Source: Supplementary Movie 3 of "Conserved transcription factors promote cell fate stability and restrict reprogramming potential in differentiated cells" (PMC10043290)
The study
The authors study whether certain transcription factors affect how readily differentiated cells change identity, using knockdown in cultured mouse and human cells and in a mouse heart-injury model. Four of these factors (ATF7IP, JUNB, SP7 and ZNF207) are together called AJSZ.

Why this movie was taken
It is part of a check on heart muscle cells lacking these factors. The cells are ventricular-like cardiomyocytes made from human induced pluripotent stem cells, transfected with siRNAs against all four factors (siAJSZ) and filmed at day 28. They are loaded with Fluo-4, a calcium dye that is brighter when calcium rises, and kept in Tyrode's solution. Single greyscale panel, widefield automated microscope, no labels or scale bar in the frames. The methods give 100 images per second for 5 s, which fits the 500 frames. A separate movie shows siControl cells.

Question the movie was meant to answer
How does the calcium signal behave over time in cardiomyocytes with these four factors knocked down, for comparison with control cells?

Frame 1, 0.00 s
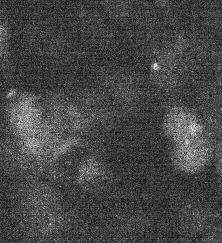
These ventricular-like cardiomyocytes turn each action potential into a calcium pulse. Depolarisation opens L-type channels, and the calcium that enters triggers more release from the sarcoplasmic reticulum through ryanodine receptors. Calcium then binds troponin C and drives contraction, until SERCA pumps it back into the store and the sodium-calcium exchanger expels the rest. Cardiomyocytes derived from iPSCs often beat without pacing, and gap junctions can synchronise those that touch. Fluo-4 reports the cytosolic pulse. Here ATF7IP, JUNB, SP7 and ZNF207 have been knocked down, so the movie asks whether cells depleted of these factors still run this cycle, with what rate, rise and decay; judging that needs the siControl movie.

At this moment no cell is at the height of a transient, but not all are necessarily at rest. Fluo-4 is faint in most of the field, barely above the noise of a 10 ms exposure, yet the outer part of a broad group of cells and a compact two-lobed cell or pair stand out, the pair's upper lobe almost as strongly as its lower. They may still be clearing calcium from a beat just before filming began, although one frame cannot separate that from more dye or thicker cytoplasm. The few small bright spots may be dye trapped in organelles or debris. Whether the cells beat, and together, is still unknown.

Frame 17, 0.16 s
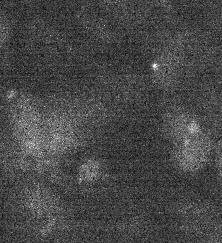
The two-lobed cell or pair is clearing calcium, probably at the end of a transient. Its Fluo-4 signal falls over these 160 ms, most clearly in the upper lobe, while its small bright spots persist, which fits trapped dye rather than cytosolic calcium. The outer part of the broad group and the cell at the field's edge fade too, so much of the brightness in the first frame was residual calcium, not just dye or thickness. SERCA and the sodium-calcium exchanger would be doing this work.

Within the broad group, the inner cell or region does two things at once. A bright strip along its lower margin fades over about 100 ms, like the rest of the residual calcium, while the body just above it brightens slightly within the first 80 ms. These are probably separate processes, late clearance at the margin and a new, weak diastolic release in the body, rather than one release spreading through the cell. Ryanodine-receptor leak could supply the second. The rise is small against the noise, and relaxation shifting thicker cytoplasm could contribute. The compact cell below changes little.

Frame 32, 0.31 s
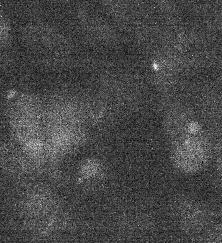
A small, thin part of a cell at the edge of the broad group briefly releases calcium on its own. It is absent at 0.21 s, bright as a short streak by 0.24 s, shrunken at 0.26 s and nearly gone by 0.28 s, without moving. This fast rise and decay over tens of milliseconds resembles a calcium spark, in which a cluster of ryanodine receptors opens and calcium then diffuses away and is pumped back. The elongated shape could mean several sites firing along a thin process, though a particle drifting through focus remains possible.

The inner cell brightens further in its lower body from about 0.21 s, most at 0.23 s, then the signal becomes more diffuse by 0.31 s without returning to its low point. Patchy, repeated local release on a slowly rising level fits this, with noise or contraction still possible. The upper lobe of the two-lobed cell finishes dimming while its lower lobe is already at its resting level, so the upper lobe clears calcium more slowly. No cell shows a sharp, whole-cell upstroke.

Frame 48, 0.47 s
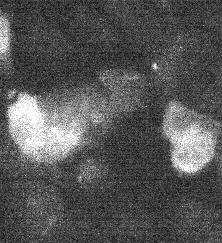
The cardiomyocytes fire a true whole-cell calcium transient, which shows that knockdown cells still couple excitation to store release. Both cells of the broad group jump from near rest at 0.39 s to bright by 0.42 s. That is too fast and too widespread for a creeping release wave, and fits an action potential opening L-type channels across the membrane. The outer cell lights first along its margins and its interior fills in by 0.47 s, probably because iPSC-derived cardiomyocytes generally lack T-tubules, so that release spreads inward from the membrane (PMC10060306); a nucleus could also look like this.

The inner cell's lower body was already brightening before the beat and reaches half-height about 10 ms ahead of the outer cell, so diastolic release there may have helped trigger it. The thin neighbouring extension rises more weakly. The edge cell and the two-lobed pair follow only about 30 ms and 35 to 45 ms after the outer cell, the pair's lower lobe before its upper. This step in timing suggests delayed conduction out of the group, or separate pacemakers. The compact cell below has barely begun to change, so whether it is coupled cannot be judged yet.

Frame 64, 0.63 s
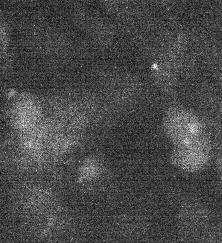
The cardiomyocytes now clear the calcium they released, so the knockdown cells complete a transient rather than staying overloaded. Fluo-4 falls smoothly from about 0.50 s and is close to diastolic level in the edge cell and the thin extension by 0.63 s, probably through SERCA reuptake, with help from the sodium-calcium exchanger.

The cells do not relax in step. The outer cell of the broad group holds its signal longer than the inner one, about 155 against 125 ms at half-height, while the inner cell's lower margin keeps a small bright patch at 0.55 to 0.58 s. That suggests lingering local release or slower uptake there. The upper lobe of the two-lobed pair catches up with the lower by about 0.52 s and then clears more slowly, keeping about 40% of its rise at 0.63 s against 20% in the lower. The bright spot inside the pair shifts and slides back with the transient, so the pair contracts.

The compact cell does respond: it brightens by about an eighth between 0.45 and 0.54 s, well after its neighbours, then fades slowly. This fits a weak, late transient, although a pull from the contracting group could add to it.

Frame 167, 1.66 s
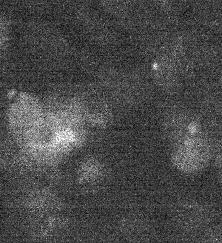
The cardiomyocytes are beating regularly: the broad group starts whole-cell transients near 0.42, 1.03 and 1.66 s, about 95 beats per minute. Each clears quickly, with signal highest around 1.06 to 1.10 s and near-diastolic levels by about 1.34 s, so the knockdown cells repeatedly reload and release their stores.

Late in diastole, the inner cell's calcium climbs from about 1.50 s, after a brief local release at 1.37 s, while its neighbour stays dim, and its lower body is again brightest as the upstroke begins. This strengthens the idea that it leads the beat. Local ryanodine-receptor release could drive inward sodium-calcium exchange current, which contributes to automaticity in stem-cell-derived ventricular cells (PMC6042741), although slow depolarisation admitting calcium could look the same.

The thin process beside it flashes at 0.78, 0.93 and 1.42 s, always in place, so it is a recurrent local release site rather than a drifting particle. Its timing is irregular, twice in one diastole and at different intervals before the beat, which fits spontaneous release better than a fixed trigger. The two-lobed pair again lags by about 35 to 45 ms, favouring conduction over independent pacemakers. The compact cell again brightens weakly after the second beat.

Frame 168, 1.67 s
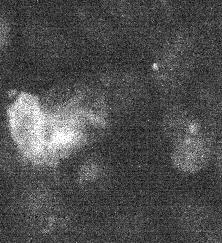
The action potential has now reached the outer cell of the broad group, which releases calcium along almost its whole periphery in about 10 ms. Its near and far margins brighten together while the middle stays dimmer. A calcium wave diffusing in from the inner cell would typically advance only about a micrometre in that time, so fast electrical spread, probably through gap junctions, fits better. L-type channels would then trigger the ryanodine receptors nearest the membrane first. The first beat showed the same margin-first pattern, so it is a repeatable feature of this cell, although a slower-filling nucleus could still explain the dim centre.

The inner cell was already brightest in its lower body and now intensifies and broadens there, consistent with it leading. The thin extension rises weakly too. The two-lobed pair and compact cell do not respond, so the pair's delay holds on this beat so far.

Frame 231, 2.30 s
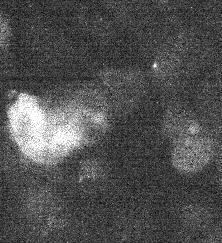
The cardiomyocytes complete the third calcium transient and begin a fourth by 2.30 s, holding the roughly 0.63 s rhythm. The outer cell's dim centre has filled by 1.78 s, consistent with calcium reaching the interior late, though a slowly equilibrating nucleus remains possible. The broad group then loses most of its signal by 1.88 s and is near rest by 1.98 s.

The two-lobed pair and edge cell are bright by 1.78 s, and the pair stays brighter than the group at 1.88 s, so its whole cycle is delayed, now by about 43 ms in its lower lobe against 33 to 36 ms on the first two beats. A faint area between group and pair also brightens. It fires at nearly the same time as the pair rather than clearly before it, so it may be a conducting bridge of dim cells or simply part of the same late network.

The thin process flashes at 2.09 s and again near 2.16 s, and the inner cell's lower body rises through 2.20 s while most of the outer cell stays dim. The inner cell's recurring rise strengthens the leading-cell idea, though it cannot separate store release from slow depolarisation. At 2.30 s the pair again lags. The compact cell brightened weakly after the third beat, as after earlier ones.

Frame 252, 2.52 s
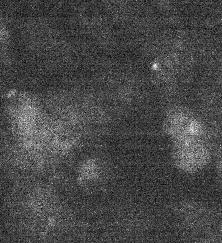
The cardiomyocytes complete the fourth transient in the same order as before: inner cell, outer cell, then edge cell, bridging cells and pair. The last three fire within about 10 ms of one another near 2.33 s, roughly 45 ms after the outer cell. So long a step between cells so close together fits a weak junction out of the group rather than smooth spread, and the near-simultaneous firing beyond it does not show that the bridge passes the signal to the pair. The delay has grown by more than 10 ms since the first beat. The pair's upper lobe, the part nearer the bridge, lags the lower and nearly matches it by 2.40 s, which could mean weak coupling between two cells or slow filling within one.

The outer cell's dim centre fills within about 40 ms. Most of the group's signal is lost by 2.48 s, probably through SERCA and sodium-calcium exchange, while the inner cell's lower margin again clears last. That recurring patch marks a site of slower uptake or prolonged release.

The compact cell brightens slightly after the beat and stays raised as its neighbours dim, again fitting a weak, late transient, with movement possibly adding to it.

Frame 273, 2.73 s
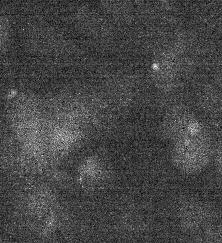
The cardiomyocytes are in diastole, with clearance in some cells overlapping a new calcium rise in another. The outer cell of the broad group and the two-lobed pair keep losing Fluo-4 signal, probably through SERCA and sodium-calcium exchange. The pair's upper lobe looks dimmer than the lower throughout because its resting level is lower; relative to its own transient it clears more slowly, keeping about 42% at 2.52 s and 14% at 2.63 s, against 22% and 4% in the lower lobe. The two lobes therefore differ in uptake or late release as well as in activation time.

The inner cell's body brightens unevenly from about 2.59 s and exceeds its fading neighbour by 2.73 s, repeating the pre-beat rise. A small site beside it, the thin process, flashes around 2.60 s and has nearly faded by 2.66 s. If the rhythm holds, the next beat is due near 2.92 s, so this flash comes earlier than previous ones. That weakens a fixed trigger role and fits spontaneous local release.

The compact cell fades back slowly from its small post-beat rise.

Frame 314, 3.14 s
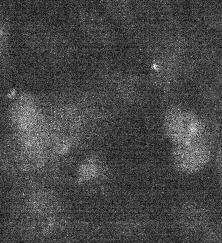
The cardiomyocytes fire their fifth beat on schedule near 2.91 s, so the earlier thin-process flash neither advanced nor reset the rhythm. A second flash there at 2.82 s, in the same diastole, further favours spontaneous leak over a fixed trigger. The inner cell's lower body climbs again through 2.87 s, keeping it the likeliest leader.

The outer cell again lights its margins first, with its centre filled by 3.00 s. The bridging area, edge cell and pair are still near rest at 2.93 s and fire almost together about 50 ms after the outer cell, so the delay out of the group keeps lengthening. The thin process now rises in two steps, weakly with the group and then more strongly at 2.99 s with the cells beyond it, so it probably belongs to, or overlaps, a cell on the late side of that weak junction. By 3.14 s most of the calcium is cleared, with the inner cell's lower patch and the pair lagging, the pair's upper lobe most of all.

The compact cell brightens modestly again, starting about 0.1 s after the beat; it may have a weak, late transient, or be pulled into focus by contracting neighbours.

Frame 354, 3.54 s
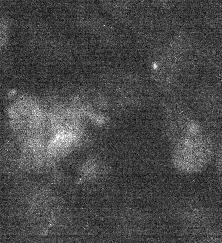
The cardiomyocytes clear their fifth transient and fire a sixth by 3.54 s, close to the expected time, so the knockdown cells keep reloading their stores on a steady rhythm. The inner cell again leads. Its calcium climbs unevenly from about 3.27 s as its neighbour fades, settles along the lower body by 3.47 s, then surges there as the outer cell rises more weakly, most clearly along its upper margin.

The thin process flashes at 3.41 s and is dark again by 3.47 s, before rising with the beat. Its release therefore ends before the upstroke, and its lead time varies between beats, which fits spontaneous ryanodine-receptor leak better than a trigger. It starts this beat slightly earlier and more strongly than previous ones.

The pair's lower lobe again reaches its resting level first, while the upper lobe still holds a little of its rise at 3.28 s. This supports a lasting difference in calcium handling, on top of the upper lobe's later activation; the pair has yet to fire. The compact cell slowly dims after 3.14 s, consistent with a weak, late transient, though focus shift remains possible.

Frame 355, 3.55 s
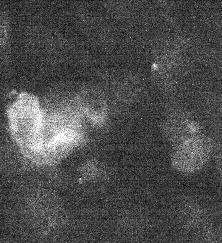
The outer cell of the broad group now releases calcium in force, within a single 10 ms step of the inner cell's surge. Its whole periphery brightens almost together, on the side facing the inner cell and on the far side alike, leaving a dimmer oval centre. A calcium wave crossing from the inner cell should light the near side first, so this again fits an action potential opening L-type channels around the membrane. The weak rise at 3.54 s was then probably the foot of this upstroke.

The inner cell's lower body intensifies and its signal spreads toward the shared border, while its upper body changes much less. Its release is therefore uneven even during a full beat, perhaps because stores or ryanodine receptors are concentrated below, though thicker cytoplasm there would also exaggerate it.

The two-lobed pair, edge cell and compact cell do not respond yet, keeping the usual order.

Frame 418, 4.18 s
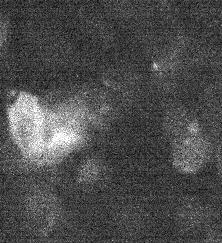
The cardiomyocytes complete their sixth transient and start a seventh at about 4.18 s, again roughly 0.63 s after the last, so the knockdown cells sustain release and refilling without a missed beat. By 3.65 s the outer cell's centre has filled, and the bridging area, edge cell and pair have fired together, now 50 to 55 ms behind the outer cell. The thin process again brightens twice, with the group and then more strongly at 3.63 s with these late cells. The edge cell is nearly dark by 3.76 s while the pair stays well raised, so cells activated at similar times clear calcium at different rates, perhaps through different SERCA activity.

During diastole the inner cell's body slowly gains calcium again, concentrated in its lower part by 4.07 s. The outer cell's lower part looks slightly brighter than its surroundings but holds a constant level, so it shows no diastolic release of its own.

The thin process flashes briefly at 3.88 s and again about 4.12 s, then joins the new beat only weakly at 4.18 s. The compact cell brightens from about 3.6 to 3.75 s and then fades, again fitting a weak, late transient or focus shift.

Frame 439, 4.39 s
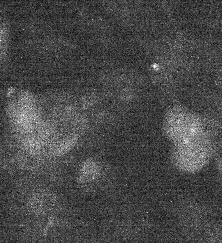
The cardiomyocytes complete their seventh transient with the longest delay so far between the broad group and the rest. Edge cell, bridge and pair reach half-height 69 to 79 ms after the outer cell, more than twice the first beat's lag. Because all three slow down together, on both sides of the group, the growing delay probably lies where excitation leaves the group, as if a weak junction were conducting less readily; the edge cell's 10 ms lead over the pair is too small to show separate routes. The thin process shows the step most clearly: it rises weakly with the group, fades by 4.23 s, then fires fully at 4.28 s with a small cell body beside it and the bridge.

The group's own transient also changes. Its signal dips near 4.23 s and rises again as the late cells fire, so the outer cell's half-width reaches about 195 ms, against 158 ms on the first beat. Late neighbours could prolong its action potential through the junction, or pull on it mechanically. The inner cell's lower margin is again the last part of it to fade.

The compact cell brightens modestly about 0.1 s after the beat, its usual delay, which supports a weak, coupled transient, though focus shift remains possible.

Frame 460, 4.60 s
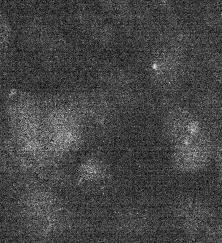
The cardiomyocytes finish clearing the seventh transient, and the inner cell then starts its next diastolic rise. The outer cell of the broad group loses most of its signal by about 4.46 s, and the inner cell's lower margin fades over the same period. After a low point near 4.49 s, the inner cell brightens unevenly from 4.53 s and is clearly raised by 4.60 s, about 0.2 s before the beat expected near 4.81 s. Leaky ryanodine receptors or slow pacemaker depolarisation could both do this.

The rise is centred in the lower body, inward of the late-clearing margin, so slow uptake and early release may involve different sites, although relaxation could also shift the cytoplasm. The outer cell's lower part stays level once it has cleared, so the early rise belongs to the inner cell.

The pair's upper lobe again clears more slowly than the lower, with about 28% of its rise left at 4.46 s against 12%, although its lower resting brightness makes it look the emptier of the two. The compact cell holds its small rise until about 4.5 s and then fades. The thin process shows no distinct flash.

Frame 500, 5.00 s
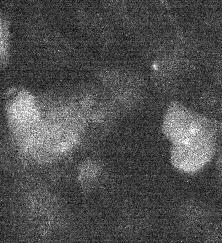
The cardiomyocytes fire their eighth transient near 4.84 s, about 0.67 s after the seventh and slightly later than expected, so the knockdown cells end the recording still beating near 95 per minute with no missed beat. The inner cell's lower body again stays raised through diastole before both group cells surge, keeping it the likeliest leader, whether through store leak or pacemaker depolarisation. The thin process flashes on its own at 4.69 s.

Activation again leaves the group late. At 4.87 s the bridge is raised mainly beside the group and the edge cell is just starting; by 4.93 s the far bridge, edge cell and two-lobed pair are bright, 58 to 67 ms behind the outer cell. After the longer pause this delay is shorter than on the seventh beat, as expected if the weak junction, or the cells beyond it, recovered a little further. The pair's lower lobe is brightest around its margin before evening out by 5.00 s, so late interior filling is not unique to the outer cell. Its upper lobe lags again.

The inner cell's lower patch again outlasts the rest of its signal. The compact cell is brightening weakly again as recording ends, as after every beat. Whether knockdown altered rate or decay requires siControl.

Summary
These ventricular-like cardiomyocytes behave as a spontaneously beating, loosely coupled network, with no pacing described. The outer cell of the broad group fires eight transients, half-risen at 0.41, 1.04, 1.67, 2.28, 2.91, 3.54, 4.17 and 4.84 s, about 95 per minute. Each upstroke occupies only a few 10 ms frames, and most signal is gone about 0.2 s later. This fits the known cycle: L-type calcium entry triggers ryanodine-receptor release, then SERCA and the sodium-calcium exchanger clear the cytosol.

Before most beats, calcium climbs in the inner cell's lower body (for example 1.50 to 1.66 s), and both group cells then fire within about 10 ms. The edge cell, bridging cells and two-lobed pair follow almost together after a delay that grows from about 30 ms to 70 to 80 ms by the seventh beat. Recovery is uneven: the inner cell's lower margin and the pair's upper lobe clear late. A thin process flashes in several diastoles at varying times. The compact cell brightens weakly and late after every beat, although motion may contribute.

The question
The movie largely answers it at the level of one field. After siAJSZ transfection, Fluo-4 rises and falls in regular whole-cell transients with sharp upstrokes and no missed beat, at intervals of 0.615 to 0.637 s and a last one of 0.67 s. The kymograph shows this best. The 3.55 s frame shows an upstroke, 5.00 s the delayed pair still bright, and 0.63 and 2.52 s the late clearance. The siControl movie also shows eight beats, 0.62 to 0.65 s apart, so basic rhythm and calcium cycling look preserved. Half-widths overlap: about 105 to 195 ms here, 90 to 145 ms in control. Control cells fire within about 10 ms of each other, but they form one continuous cluster, so the delay here could be local geometry rather than knockdown. One field per condition cannot test rate, amplitude or decay; many cells are needed. Bright peaks are clipped in both movies, which hides true amplitudes, and neither knockdown efficiency nor absolute calcium is shown.

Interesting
First, the inner cell's diastolic rise precedes most beats, so it may lead this field. Store leak driving exchanger current (known to support automaticity in stem-cell-derived ventricular cells, PMC6042741) or pacemaker depolarisation could explain it. A weaker pre-beat rise also occurs in control cells, so it need not come from knockdown. I am fairly confident of the order, not the cause. Combine voltage and calcium imaging with ryanodine-receptor inhibition or the HCN blocker ivabradine.

Second, the delay out of the group lengthens beat by beat while edge cell, bridge and pair stay together, and the thin process comes to fire in two steps (4.18, then 4.28 s). The group's transient lengthens in parallel, from about 158 to 196 ms in the outer cell. A weakening junction fits; two pacemakers drifting apart is less likely, because group and pair intervals tend to vary together. The delays are secure, the site and cause are not. Voltage imaging with a gap-junction blocker, and pacing the group, would test it.

Third, the outer cell repeatedly releases calcium around its margin first, its centre filling within tens of milliseconds (3.55 s). Sparse T-tubules are likely, as in other hiPSC-cardiomyocytes (PMC10060306), but a slow-filling nucleus is possible. Confocal line scans with membrane and nuclear dyes would decide. The cells also move: the outer cell's tip is often drawn in, then pushed out after each upstroke, probably as the later-firing edge cell pulls on it. This could distort apparent decay; repeating with blebbistatin would show how much.

